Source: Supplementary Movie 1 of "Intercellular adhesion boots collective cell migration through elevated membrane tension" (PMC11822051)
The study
The authors scratch wounds into cultured cell layers, film the cells afterwards, and test how cell-cell adhesion affects migration. Their main tool, not used in this movie, is an artificial light-switchable adhesion protein placed on the surface of MDA-MB-231 cells.

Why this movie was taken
It sets the baseline with unmodified cells before the artificial adhesion is introduced. Left panel, labelled MDA: wild-type MDA-MB-231 cells, which lack type-1 cadherins (including E- and N-cadherin). Right panel, labelled MCF-7: MCF-7 cells, which express type-1 cadherins at high levels. No drug treatment is mentioned for this movie. Phase contrast, 10x objective, no fluorescent marker; grey levels are not a reporter. The wound was made with a 200 µl pipette tip about 4 h before imaging; in both panels the cell layer starts at the bottom and the wound area is above it. According to the methods, one image every 10 min for 16 h, which fits the 97 frames; no clock is printed. Scale bar 100 µm.

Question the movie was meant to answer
How do the cells of each line move after wounding, at the wound edge and in the layer behind it, and do the two lines differ?

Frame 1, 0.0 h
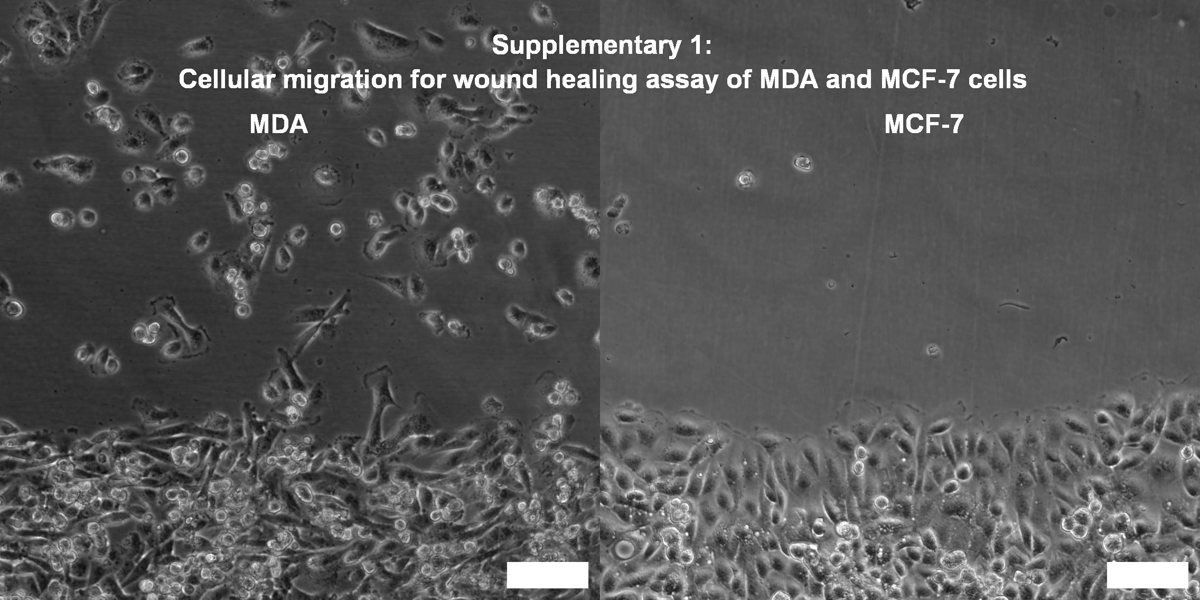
Two breast cancer lines are answering the same injury, loss of neighbours on one side, with very different adhesion machinery. In epithelia generally, a free edge frees front cells to push out Rac- and Arp2/3-driven lamellipodia, grip the substrate through integrins and pull forward with actomyosin. Cadherins, coupled to actin through catenins, let that pull pass to the cells behind, so the sheet can move together. MCF-7 cells have this link; MDA-MB-231 cells lack type-1 cadherins, so the movie asks whether their motion is coordinated at the edge and deeper in the layer.

About 4 h after scratching, both lines have already begun to respond. The MCF-7 cells form a closely joined sheet with a continuous front, thin lamellipodia fringe its edge, and many cells just behind are elongated toward the gap, which suggests, but does not prove, tension through the sheet. The MDA cells are spindle-shaped and loosely overlapping, many lying along the edge, while a few reach out singly. Isolated cells already dot their wound, some spread with ruffling margins (close-up), others round; these could be scratch survivors, resettled cells or early migrants. Round, bright cells on both layers may be dividing, dying or loosely attached. One frame cannot show motion.

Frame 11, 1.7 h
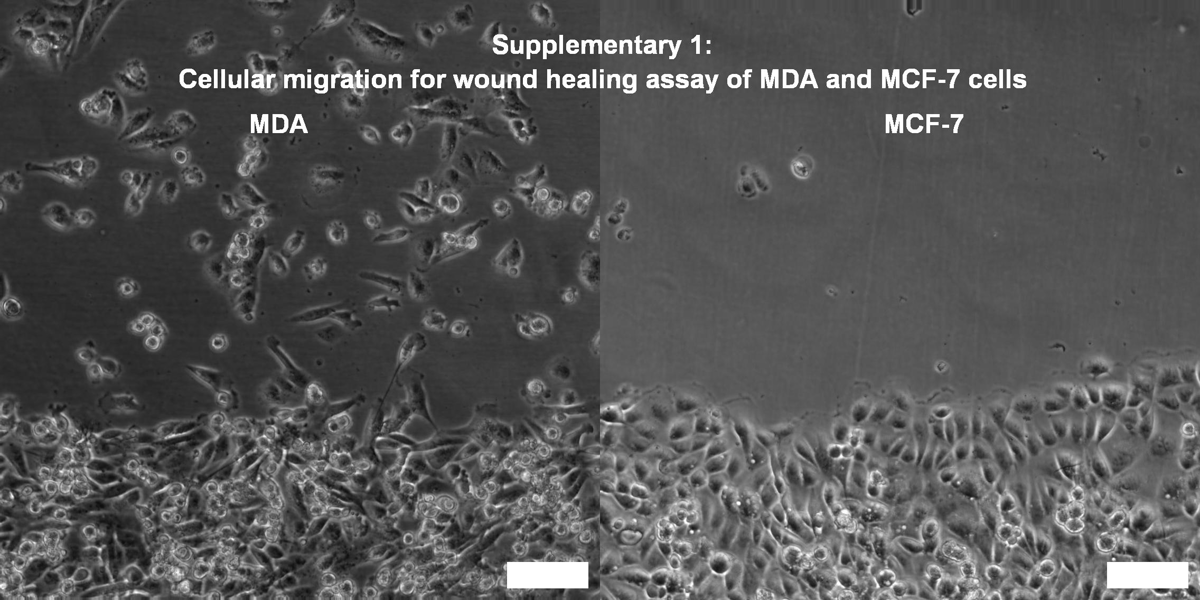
The MCF-7 cells are now moving as a sheet. Their front has advanced roughly 30-55 µm, most on the side that already led, while staying continuous. Thin lamellipodia still fringe the edge, and no cell leaves it. Cells behind follow without opening gaps: even rows well back in the layer drift outward at about 14-19 µm/h, consistent with cadherin junctions holding neighbours together as front cells pull. Several rows are less elongated than before, so their earlier shape may not have meant steady tension.

The MDA cells move about as fast but with little shared direction: the deeper layer drifts outward only about 5 µm/h, and its boundary advances less. One edge cell reaches into the wound, its body moving outward while a thin tail still stretches back to the layer; its neighbours do not follow as a group. In the wound, a stretched pair or cluster appears to come apart between 0.5 and 0.8 h, and a nearby cell rounds and respreads beside the edge without clear progress. Cells deeper in the layer also shift and reorient, so motility is not confined to the front. Missing type-1 cadherins could explain this weak coordination, but the lines differ in other ways too.

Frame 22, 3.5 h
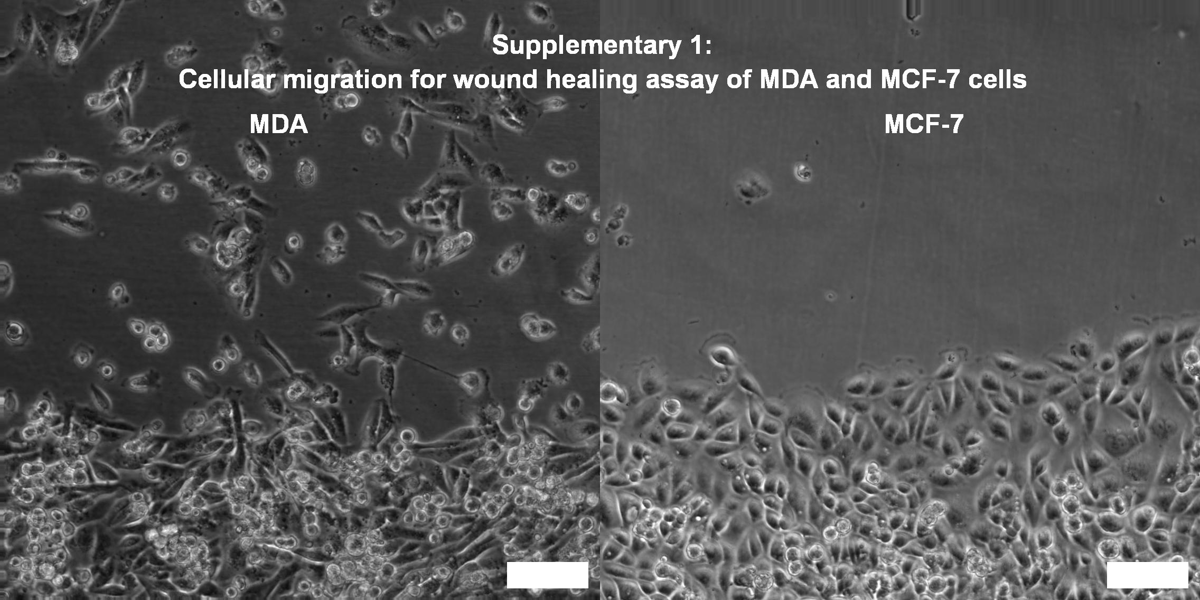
The MCF-7 sheet keeps advancing as one body: its front gains roughly another 30-45 µm, near 20 µm/h, so the pace is sustained. From about 2.8 h one front cell pushes ahead behind a broad lamellipodium, yet an elongated neighbour still joins it to the sheet. It resembles the leader cells of other epithelia, though whether it pulls its followers is unproven.

The MDA layer edge barely gains ground, although its cells stay very motile. The reaching edge cell is joined by another; by 2.7-2.8 h they form a long strand touching cells in the wound. Its rear then thins to a tail and draws away from the layer, leaving the neighbours behind. By 3.5 h a thin tether links this group to a rounded cell, so contacts form without type-1 cadherins, but here they rearrange within an hour. Deeper spindle cells now lie in local parallel bundles, perhaps through crowding alone; aligned shapes do not by themselves mean coordinated migration toward the wound.

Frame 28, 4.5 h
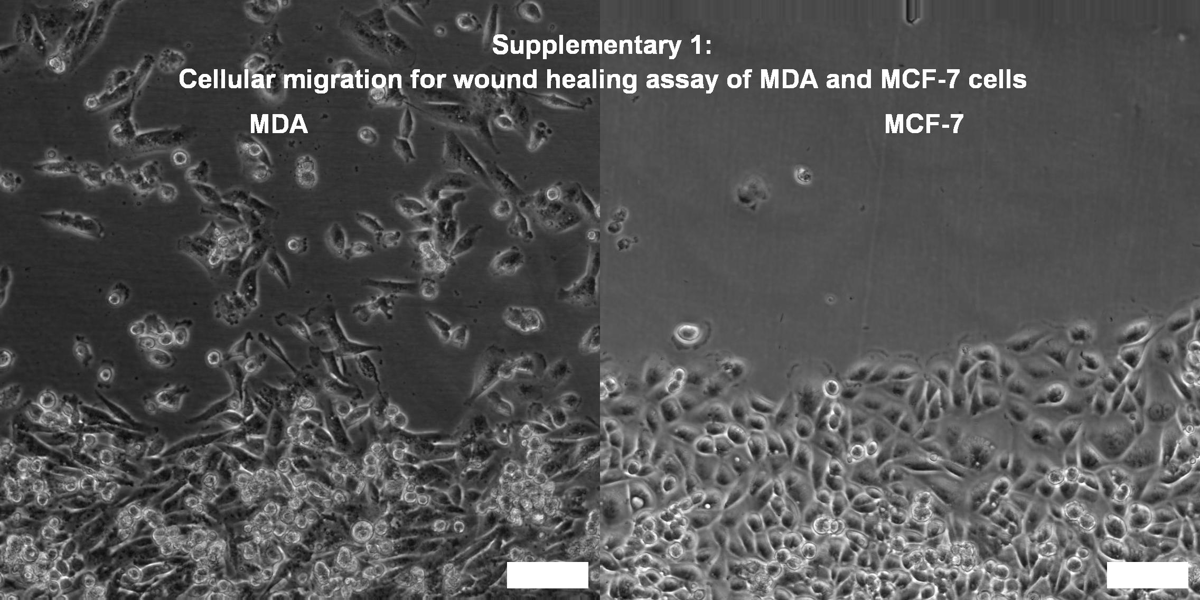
The MCF-7 sheet keeps its collective advance, gaining roughly another 15-30 µm, but one cell now escapes it. The leading cell rounds up and loses its link to the elongated neighbour by about 4.2 h, ending some 35 µm farther out; alone, it then shifts only slightly, along the front. Cadherin junctions therefore hold most cells together without making separation impossible. Its rounding could reflect mitotic entry, weakened adhesion or stress, and the sheet continues without it, so it was not needed to drive the front. A nearby rounded cell becomes a closely apposed pair at about 3.7-3.8 h, probably by dividing.

The MDA edge becomes more uneven. The tether to the rounded cell is gone by 3.8 h, and edge cells extend separately until, by 4.5 h, they meet the detached group as a loose outgrowth, beside stretches that hardly advance. In the wound, a cluster spreads a broad lamella from about 4.0 h, while a cell beside it rounds and respreads with a ruffled margin. Each cell seems to polarise largely on its own, with contacts that are brief.

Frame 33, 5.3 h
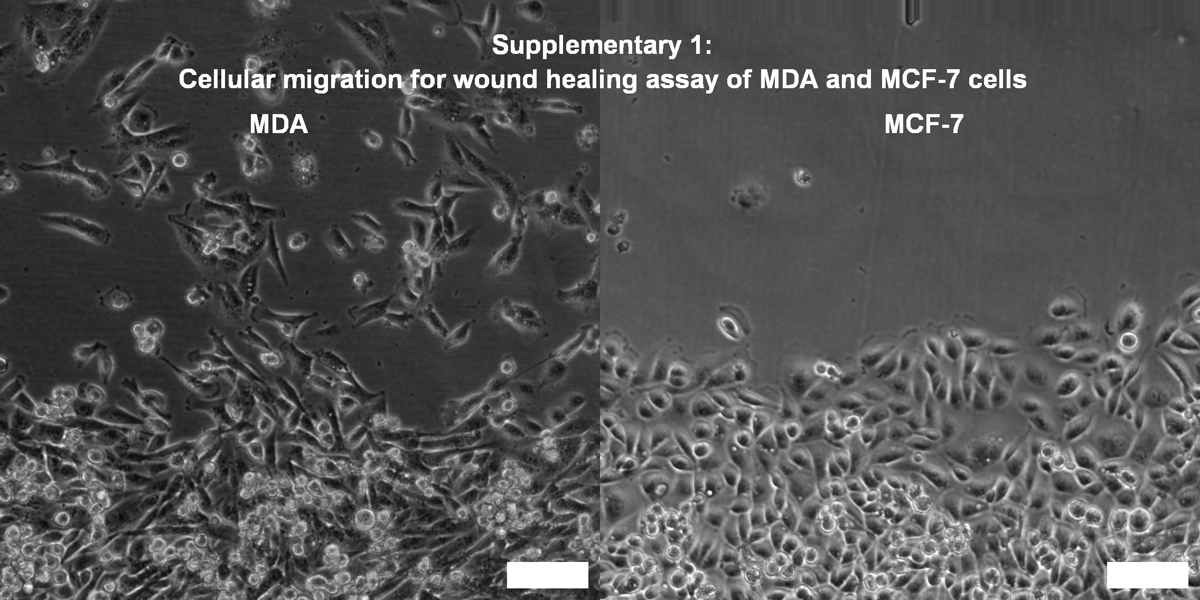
The MDA cells now fill their loose outgrowth as a stream of individually shaped cells. Spindle cells from the layer crowd into it and take up similar slanted orientations, but its tip shifts mostly sideways and the bay beside it barely advances. This shared alignment qualifies the last note's "largely on its own": crowding and contact guidance could align these cells without stable junctions. Contacts still turn over quickly. One cell leaves a rounded cluster by 4.8 h, respreads, and by 5.2 h is elongated toward the outgrowth, while another wound cell rejoins the layer.

The MCF-7 sheet gains roughly another 15-30 µm, still with a continuous front. One front cell rounds by 4.7 h and stays round as neighbours pass it; another, already round, becomes a pair around 5.0-5.2 h. Both are probably mitotic, so division need not halt the advance. The escaped cell travels about 50 µm, mainly along the front, with a small lamella suggesting active crawling: freed from neighbours, it is faster but not directed into the wound.

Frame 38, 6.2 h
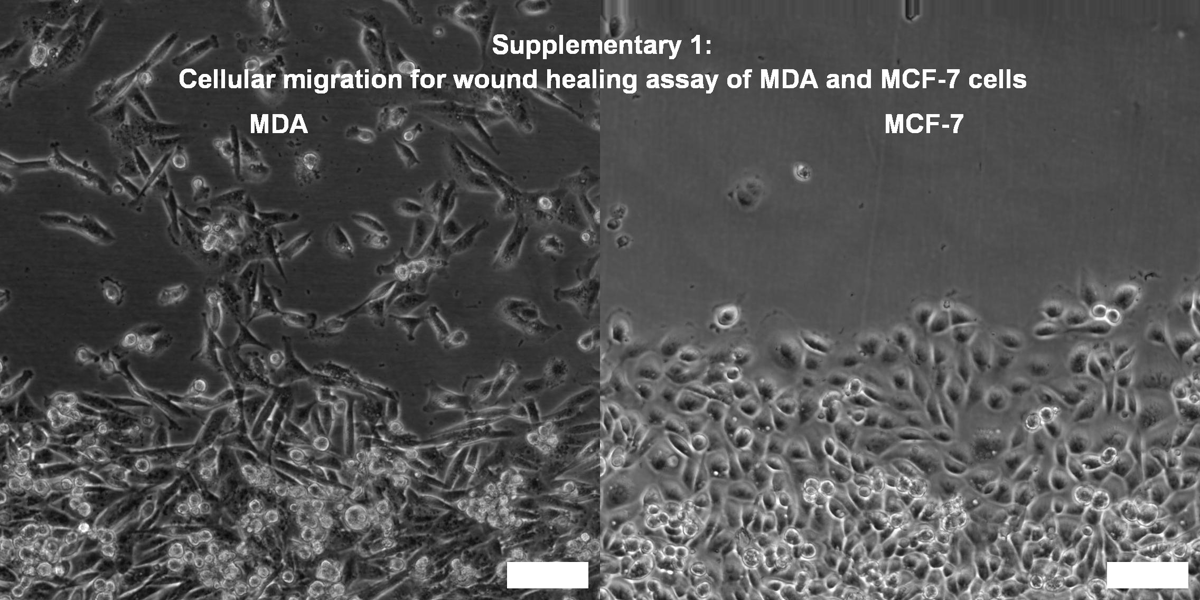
The MDA cells join their outgrowth to the cells scattered in the wound, so the gap is being bridged by a loose chain rather than an advancing sheet. From about 5.5 h, upright cells emerge from the outgrowth; by 5.8-6.2 h they nearly reach or touch the wound cluster, and a thin side strand extends toward another group. The neighbouring bays stay open. Several cells at the outgrowth's base turn from slanted to roughly wound-facing, so local alignment is itself changeable. Contact guidance along neighbours probably helps, without requiring stable junctions.

The MCF-7 sheet keeps its front intact but gains only roughly 5-25 µm; the whole field shifts by about 10 µm at 6.2 h, which makes the advance look larger. The round front cell pinches at 5.7 h and is two cells by 5.8 h, which strengthens the mitosis reading; the earlier pair flattens back into the front by about 6.0 h. Division is thus absorbed into the moving edge. The escaped cell alternates between round and oval with little net progress, and the sheet has almost caught up, so its earlier speed was not sustained.

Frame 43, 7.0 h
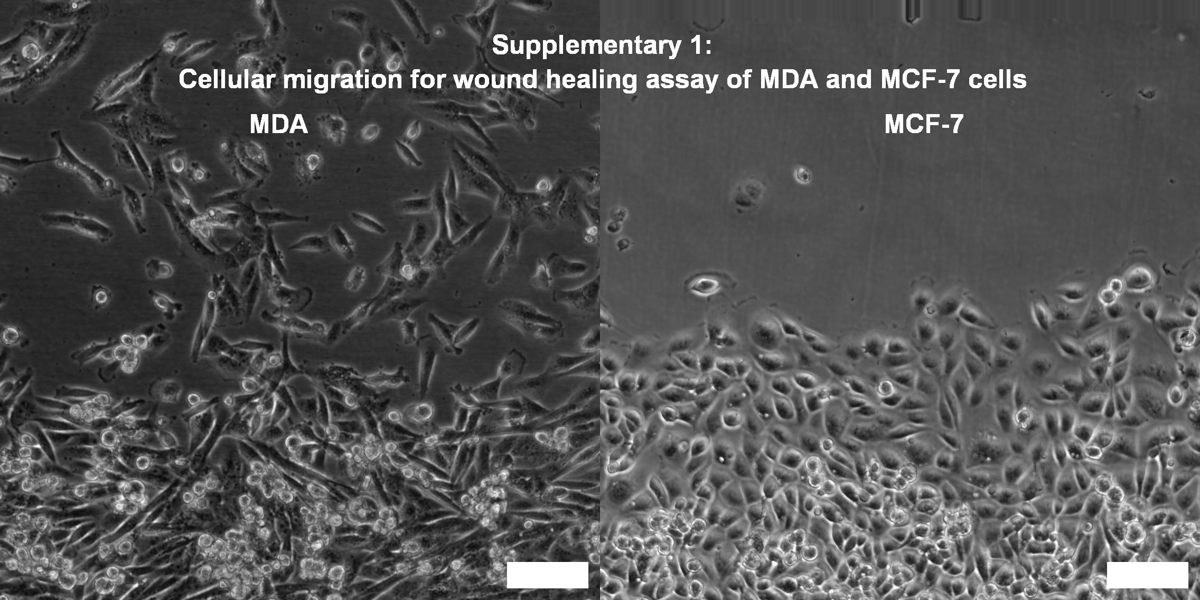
The MDA cells thin the bridge they had just built. Upright cells in its middle draw away from the layer toward the wound cluster from about 6.5 h, leaving wider gaps and only slender contacts by 7.0 h. Stronger junctions might have made these cells pull followers along; here contacts seem to yield when neighbours crawl apart. Beside the bridge, a spindle edge cell moves outward, trails a thin tail at 6.3-6.5 h, then shortens by 6.7 h and joins a rounded cluster. This looks like protrusion followed by rear release. Another cell leaves the edge and flattens alone by 7.0 h.

The MCF-7 front advances roughly another 5-20 µm without breaking, carrying the recent rounded pair with it. The escaped cell drifts along the front until about 6.7 h, then moves some 35 µm outward behind a broad lamella. It can therefore migrate into the wound after all, probably by repolarising; contact with the approaching sheet might have prompted this.

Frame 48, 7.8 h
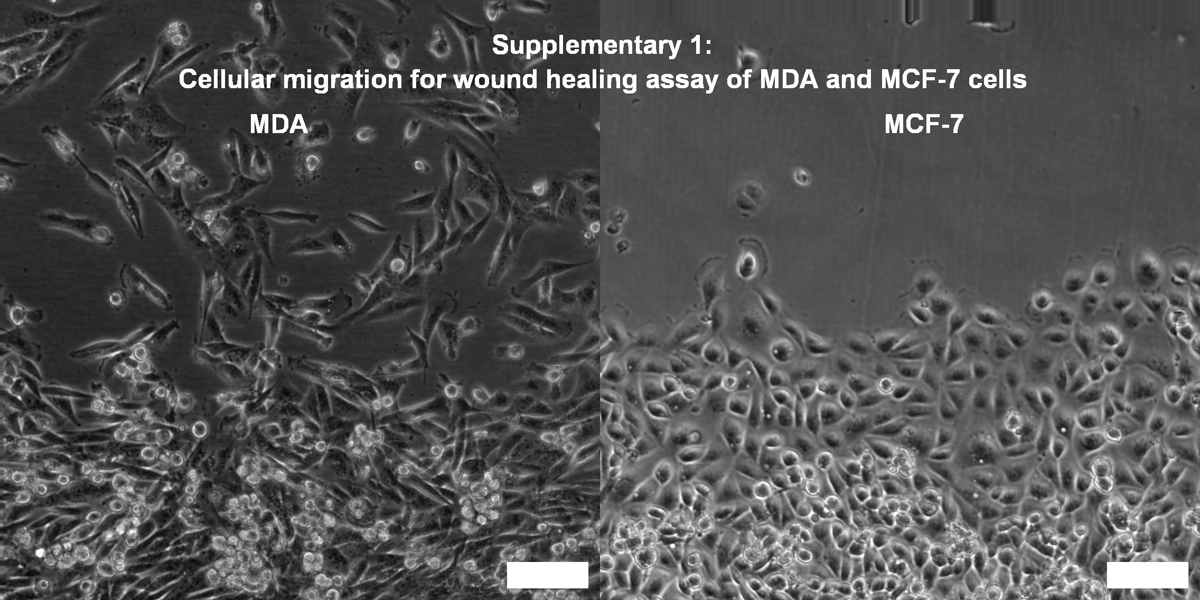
The MCF-7 sheet is closing on its escaped cell rather than leaving it behind. That cell crawls about 60 µm obliquely outward behind a broad lamella, while front cells beneath it stretch toward it; by 7.8 h an elongated one nearly or actually touches its rear. A renewed cadherin contact is possible, but phase contrast cannot show it. The local bulge could mean pulling by the escaped cell or followers extending into free space on their own. Elsewhere the front gains roughly 10-20 µm intact, and the rounded pair spreads back into it by about 7.7 h, as expected after division.

The MDA cells keep exchanging partners. The cell that had flattened alone reaches the layer again by 7.5 h, so its departure was temporary. Two wound cells meet at about 7.3 h and line up end to end, while a spindle cell elongates out of the rounded cluster. Cells spread back into the thinned base of the bridge, partly restoring it, yet neighbouring edge stretches hardly advance: motility remains high, net progress small.

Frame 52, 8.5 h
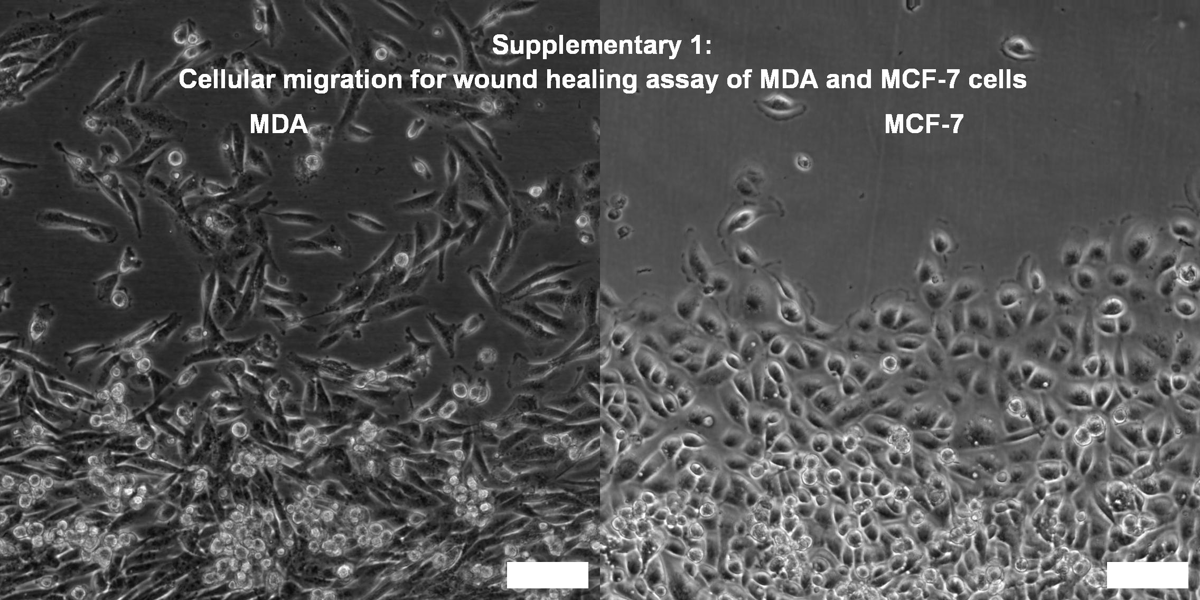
The MCF-7 sheet is still advancing, and front cells now string out behind the escaped cell. That cell narrows, then moves roughly 35-40 µm further into the wound; by 8.5 h another cell lies just behind it and an elongated one leads back to the sheet. This loose file fits renewed contact or simple following, but phase contrast cannot show whether junctions re-formed. Elsewhere the front gains only roughly 5-15 µm, unbroken, once a field shift of nearly 20 µm at 8.5 h is set aside; another small projection forms. Farther out, a lone cell that came into view from the far side of the wound crawls some 80 µm toward the sheet, with a spread margin by 8.3 h. It probably left the unseen opposite margin, so not every lone cell is an escapee from this front.

The MDA cells keep remodelling the bridge. A stretched link at its base disappears by 8.2 h and an edge cell spreads across the spot, while an upright cell still reaches down beside it. The two wound cells lying end to end contract together into a lobed body between 8.0 and 8.2 h, beside a third, round cell, then protrude separately by 8.3 h: probably abrupt adhesion loss and repolarisation. Nearby spindle cells gather into a fan-shaped bundle, and the layer's crowded edge fills outward by about 20-40 µm in places, through individual spreading rather than a shared advance.

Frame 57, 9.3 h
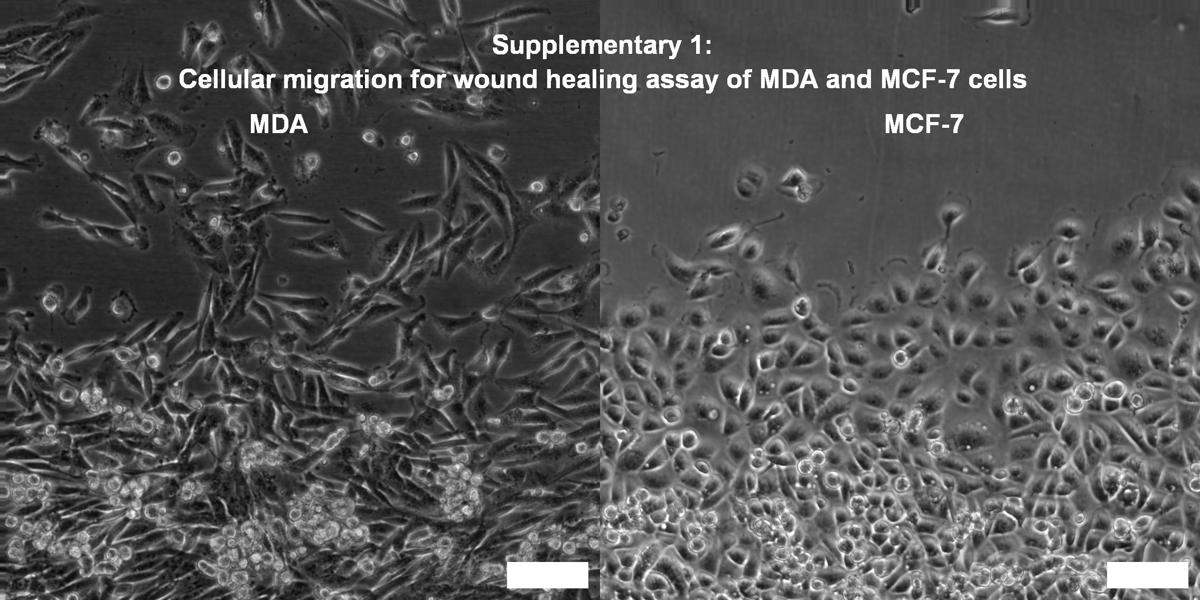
The MCF-7 sheet keeps its continuous front, gaining roughly 20 µm overall, and the escaped cell comes back toward it. It turns obliquely along the front, drawing out a thin trailing process by 8.8 h, and is compact by 9.2 h, while the small cell just behind stays within a cell length and nearly or actually touches it by 9.3 h. Only the base of the file changes: a bright cell there rounds, joined to its elongated neighbour by a thin thread. Lasting contact is therefore possible, though junctions cannot be seen. A second projection moves some 30 µm outward, still tethered by a thin stalk. Of two lone cells that came from the far side, one leaves again, while the other crawls about 90-100 µm toward the sheet and at about 9.0 h picks up a small granular body lying in the wound, which then travels with it, probably by sticking or partial uptake. Separated MCF-7 cells are thus motile but share no direction.

The MDA cells again trade contacts. The lobed wound body separates into its cells: one of the two joined cells pulls away on a thread by 8.8 h, while its former partner and the adjacent round cell stretch into a dumbbell and stand apart by 9.3 h, so no division is needed. Slanted edge cells line up side by side, and parts of the edge fill in as wound cells join, without a common advance.

